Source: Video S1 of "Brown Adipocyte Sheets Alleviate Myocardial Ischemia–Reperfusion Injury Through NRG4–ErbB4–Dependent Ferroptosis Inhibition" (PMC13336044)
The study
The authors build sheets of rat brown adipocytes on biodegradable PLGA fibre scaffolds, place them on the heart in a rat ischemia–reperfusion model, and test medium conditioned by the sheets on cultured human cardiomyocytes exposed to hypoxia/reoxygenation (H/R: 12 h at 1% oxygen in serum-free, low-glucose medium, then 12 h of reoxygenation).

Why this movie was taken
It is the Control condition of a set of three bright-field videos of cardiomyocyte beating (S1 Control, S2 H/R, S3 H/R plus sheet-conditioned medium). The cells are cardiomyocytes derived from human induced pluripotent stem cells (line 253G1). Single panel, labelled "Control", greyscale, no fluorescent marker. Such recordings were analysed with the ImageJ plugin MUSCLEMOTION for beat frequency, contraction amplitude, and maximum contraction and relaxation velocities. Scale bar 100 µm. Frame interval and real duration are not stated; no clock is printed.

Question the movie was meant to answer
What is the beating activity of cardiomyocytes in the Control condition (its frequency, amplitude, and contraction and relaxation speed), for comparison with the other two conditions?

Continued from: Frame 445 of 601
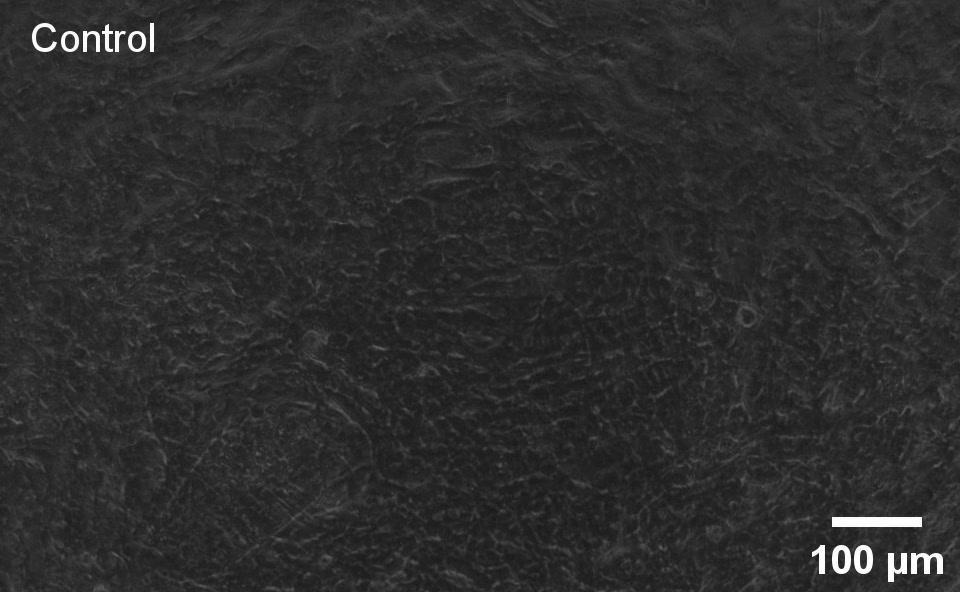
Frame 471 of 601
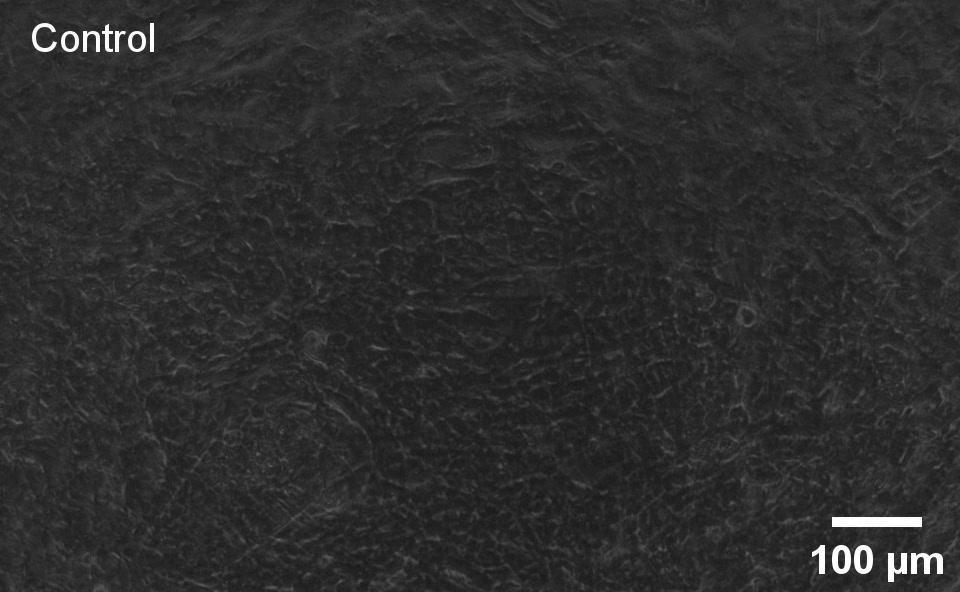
The cardiomyocytes reach the peak of the sixth contraction at about frame 457 and are relaxing by frame 471, with rather more than a third of the displacement left. The short edges above the paired rounded profiles and the longer curved contour among them look different at 471 because the cells are moving back from the shortened state held around 463.

The edges do share directions of travel within each patch, and the direction changes from one patch to the next. Tissue shortens between the oval outline and the mobile patch beside it, while tissue beside the pair is stretched. Such a mosaic is what locally aligned cells produce: each patch pulls along its own sarcomere axis, and patches that pull less are lengthened by those that pull more.

Width and height match the earlier beats, so neither fatigue nor a build-up of diastolic tension is evident after six contractions.

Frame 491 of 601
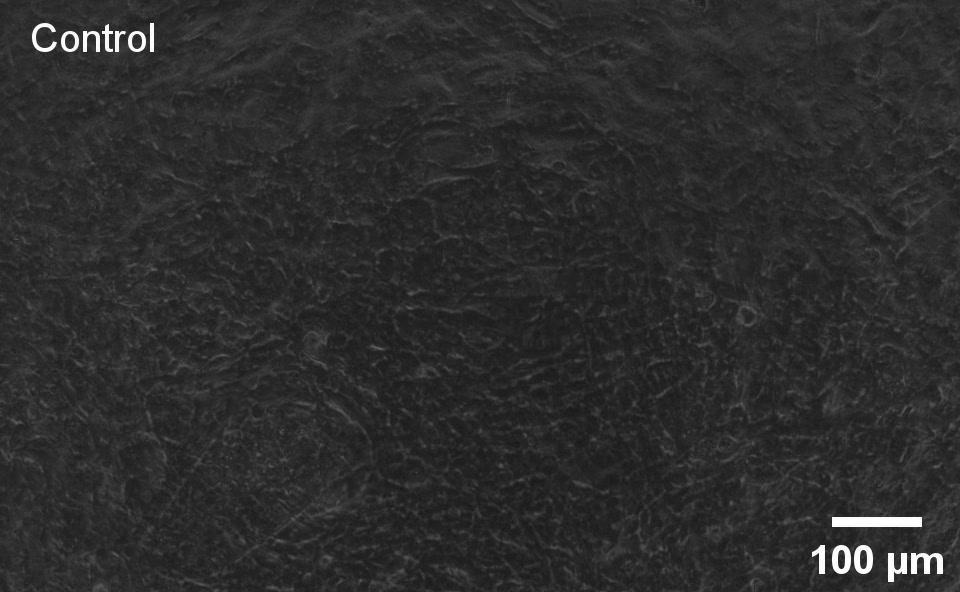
The cardiomyocyte layer finishes relaxing and is back in diastole well before frame 491. From about 37% of peak displacement at frame 471 it falls to 16% by 475 and about 1% at 491, so the sharpening of short edges early in this interval is coordinated recoil. The patch beside the oval outline slides its last 2 µm home.

SERCA and the sodium–calcium exchanger are probably returning cytosolic calcium to its resting level, after which titin, the cytoskeleton and adhesions hold the cells at length. None of these is visible directly. The contours settle within a few tenths of a micrometre of where they began the movie, so six contractions have left almost no permanent deformation.

The quiet that follows is an ordinary pause between beats. It is the state in which stores reload and the membrane drifts toward the next discharge.

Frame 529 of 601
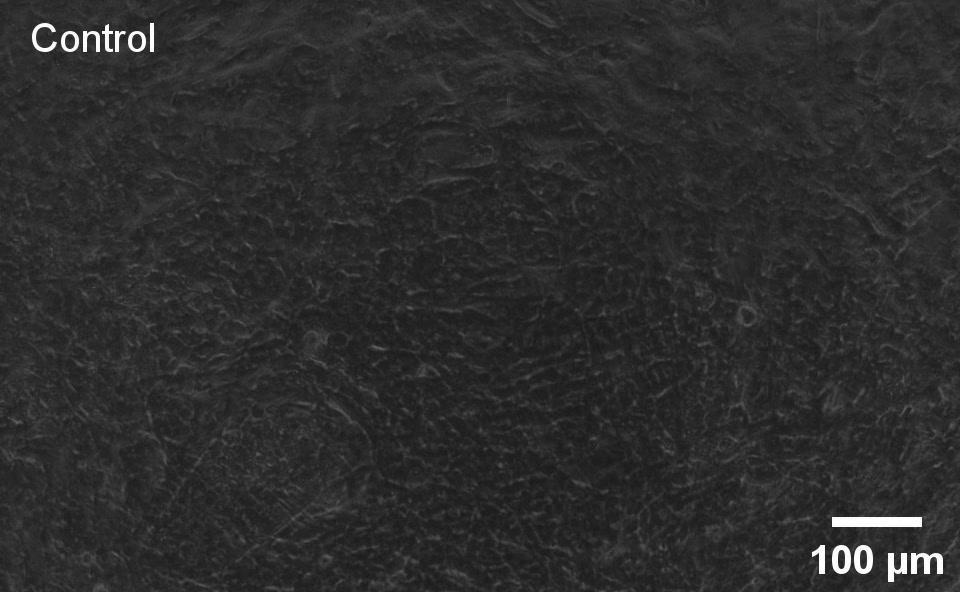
The cardiomyocyte layer rests until about frame 525 and then starts a seventh contraction, which is about 40% complete at frame 529. The movement is already visible beside the oval outline, where the mobile patch has shifted about 2.5 µm. The half-rise falls about 87 frames after the last one, so the rhythm is still regular.

Near the isolated ring, a row of short, rung-like contours lies about 13 µm apart, far too wide for sarcomere striations, which are about 2 µm. They are probably cell borders or surface folds. The row holds still through the pause, and its spacing has not clearly changed at 529.

Cells there may be pulled about equally from both sides, firmly attached or less contractile. Since they lie in a layer that starts to move almost at once, weak local motion is not evidence that the impulse failed to reach them.

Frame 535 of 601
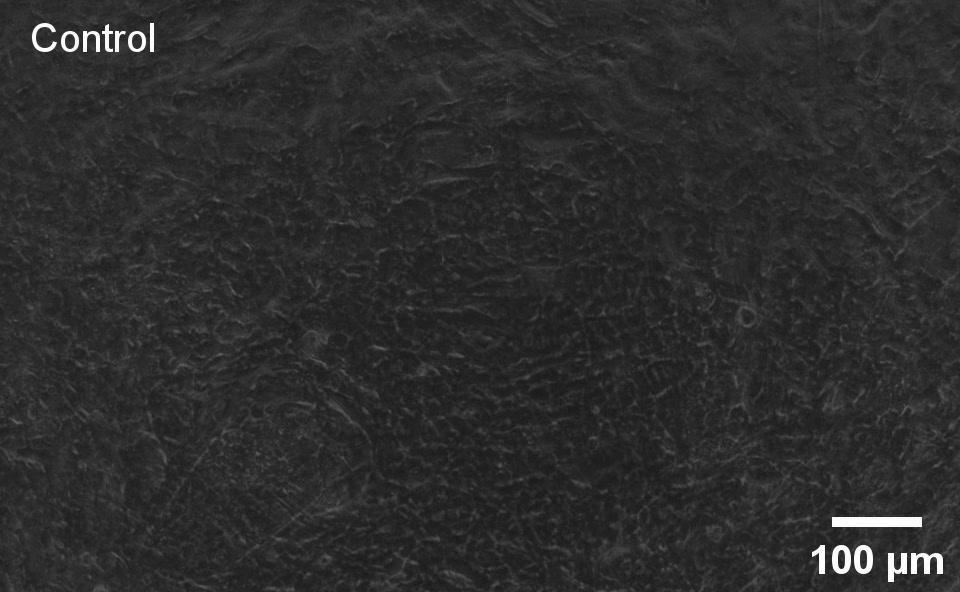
The cardiomyocytes are in the steep rise of the seventh contraction: shortening climbs from about 40% of its peak at frame 529 to about 90% at frame 535. The patch beside the oval outline moves from about 2.5 to nearly 6 µm in these six frames, at up to about 0.7 µm per frame, while the paired rounded profiles and the ring shift by less than about 1 µm.

This is the phase when most myosin heads are being recruited. Calcium released from the sarcoplasmic reticulum is probably saturating troponin while the cells take up slack against their neighbours. The rise slows toward frame 535 as shortening meets growing resistance from stretched neighbours and adhesions, and perhaps as calcium nears its peak.

Short edges that look redrawn here, on the side of the pair away from the ring, are being carried along by this shortening, in the direction seen in the earlier beats.

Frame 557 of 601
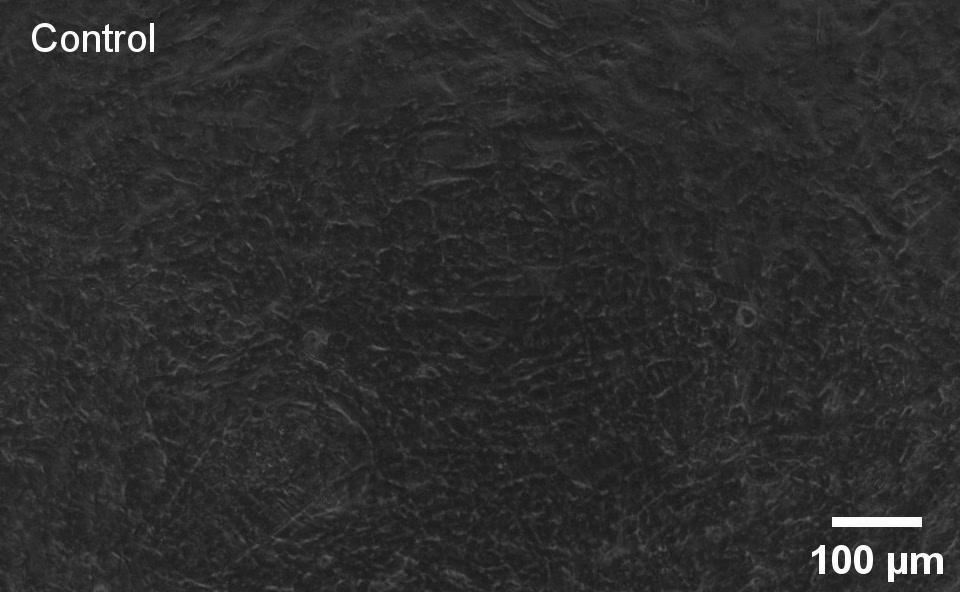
The cardiomyocytes peak in the seventh contraction at about frame 543 and pass half-relaxation near frame 556, so at frame 557 a little over 40% of the displacement remains. The layer is strongly shortened from 535 to about 550. The change at 557, when edges above the paired rounded profiles shift and the cup-shaped contour becomes clearer, is recoil toward the resting arrangement.

The cup-shaped contour is the one noted near frame 385, at the same stage of relaxation. It is probably a lasting cell border or fold whose visibility follows the beat, as cells around it move by about 1 µm.

The fall is smooth, with no secondary shortening on the way down, so no sign of an after-contraction from unstable calcium release is seen. Such events would matter after hypoxia/reoxygenation, when calcium overload is common, and their absence is a useful feature of this baseline.

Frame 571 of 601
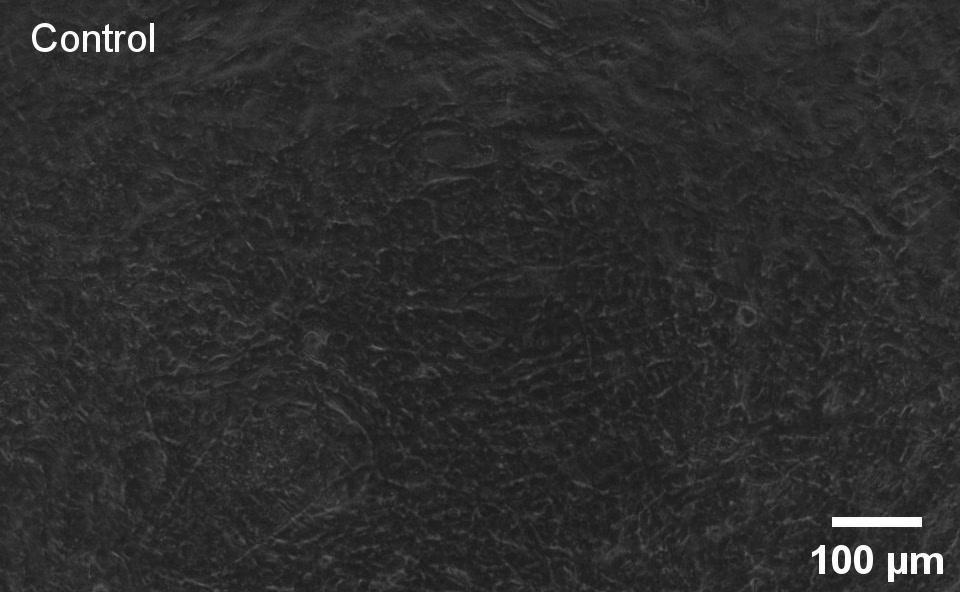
The cardiomyocyte layer completes the relaxation of its seventh beat. About 43% of the displacement remains at frame 557, about 15% by 562 to 564 and only about 4% at 571. The soft edges around 562 to 564, in the patch between the paired rounded profiles and the isolated ring, therefore belong to the tail of this beat and are not a separate twitch.

The last part of relaxation is slow compared with the drop before it, as in earlier beats. Calcium is probably approaching its resting level, where its removal slows, and the few remaining cross-bridges detach while the stretched neighbours finish pulling the cells back.

By 571 the oval outline, the darker member of the pair and the cup-shaped contour have regained their resting appearance. The layer is back in diastole with its cell borders intact.

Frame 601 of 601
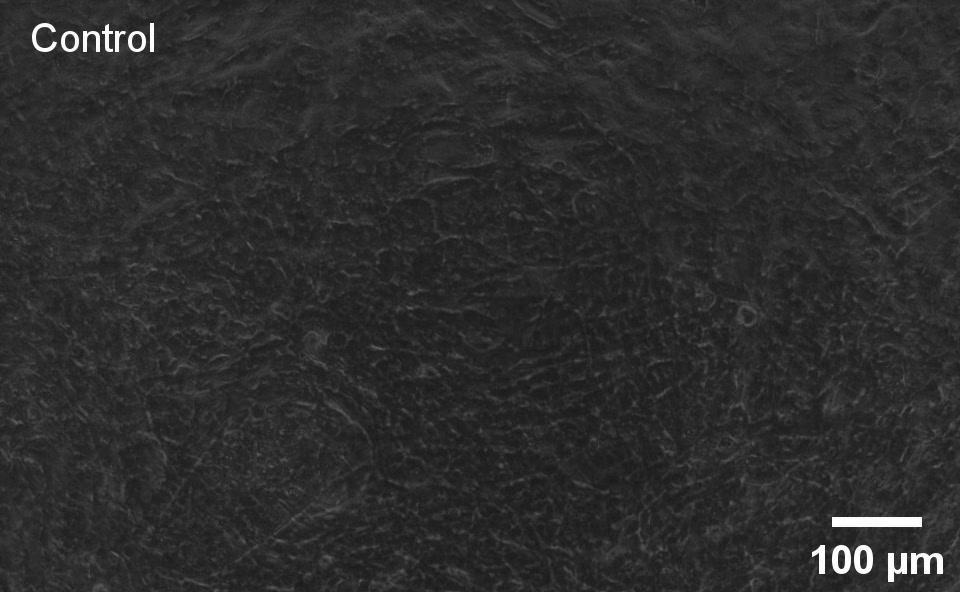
The cardiomyocyte layer spends the rest of the movie in diastole. The last few percent of shortening disappear by about frame 580, and no contour moves from then to 601; the slight softening of the thin curved edge near 581 is not a twitch. With beats about 86 frames apart, the next would be due some 12 frames after the movie ends, so this quiet is expected and does not mean that beating has stopped.

Seven contractions have passed, with intervals of 85 to 87 frames and nearly constant size. Each began almost together across the field and ended with nearly complete recoil. Pacemaking, calcium cycling and the mechanical links between cells must therefore be working reliably, although only movement reports them here.

The layer remains continuous and its borders are stable. The rate in beats per minute and the speeds in micrometres per second still need the true frame interval, which the movie does not give.

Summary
The control cardiomyocytes beat regularly throughout. A spontaneous impulse probably paces the continuous layer: gap junctions spread it, calcium release lets myosin shorten the cells, and calcium removal lets them recoil.

Seven contractions begin near frames 9, 95, 181, 267, 353, 440 and 526 and peak near 25, 111, 197, 284, 369, 457 and 543. Each rises in about 8 frames (10 to 90%), falls over about 14, and is followed by a still diastole. The cells move in different directions in different patches: some tissue shortens by about 8% while tissue beside it is stretched by a few percent. The contours return to almost the same places after every beat, and the movie ends in diastole.

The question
Largely answered, in frames. The beat interval is 86.3 frames, varying by only about 0.6. If the movie runs at 30 frames per second, which is unstated, the rate is about 21 per minute. At the peak a typical patch has moved about 1.2 µm, and the most mobile one, beside the oval outline, 6 to 7 µm. The twitch lasts about 26 frames at half height. Maximum contraction speed is about 1.7 times maximum relaxation speed over the whole field; in the most mobile patch the two are about 0.7 and 0.6 µm per frame. Speeds per second need the true frame interval. MUSCLEMOTION reports relative displacement, not absolute shortening or force, and its authors recommend more than 70 frames per second for the upstroke (PMC5805275).

As a comparison, and only if the three movies share a frame interval, the H/R movie has five weak, less regular beats 122 to 144 frames apart, with typical movement of about 0.3 µm. The H/R plus sheet-medium movie has six beats about 107 frames apart, with about 0.9 µm. One field per condition cannot give statistics.

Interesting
1. Contraction is consistently faster than relaxation. Slow calcium removal, common in immature iPSC-derived cardiomyocytes (PMC5808345), could explain this, as could a long action potential or slow cross-bridge detachment. Confidence is high for the asymmetry and low for the cause. Simultaneous voltage, calcium and motion recording would separate them.

2. Contraction begins within about two frames across roughly 1 mm, but half-relaxation is spread over about five. One pacemaker driving well-coupled cells that clear calcium at different rates would explain both. Confidence is moderate, since no wave is resolved and passive dragging could blur timing. Fast calcium mapping with and without a gap-junction blocker would test it. Comparing ivabradine with a block of calcium release would test the pacemaker, because the funny current alone is too small to drive these cells (PMC5808345).

3. The isolated ring and the nearby rung-like row move only about 1 µm, in step with the beat. Cells there may be pulled equally from opposite sides, firmly attached or non-contractile. Confidence is low, because bright field cannot separate these. Traction-force microscopy, followed by troponin and vimentin staining of the same field, would distinguish isometric muscle from non-muscle cells.

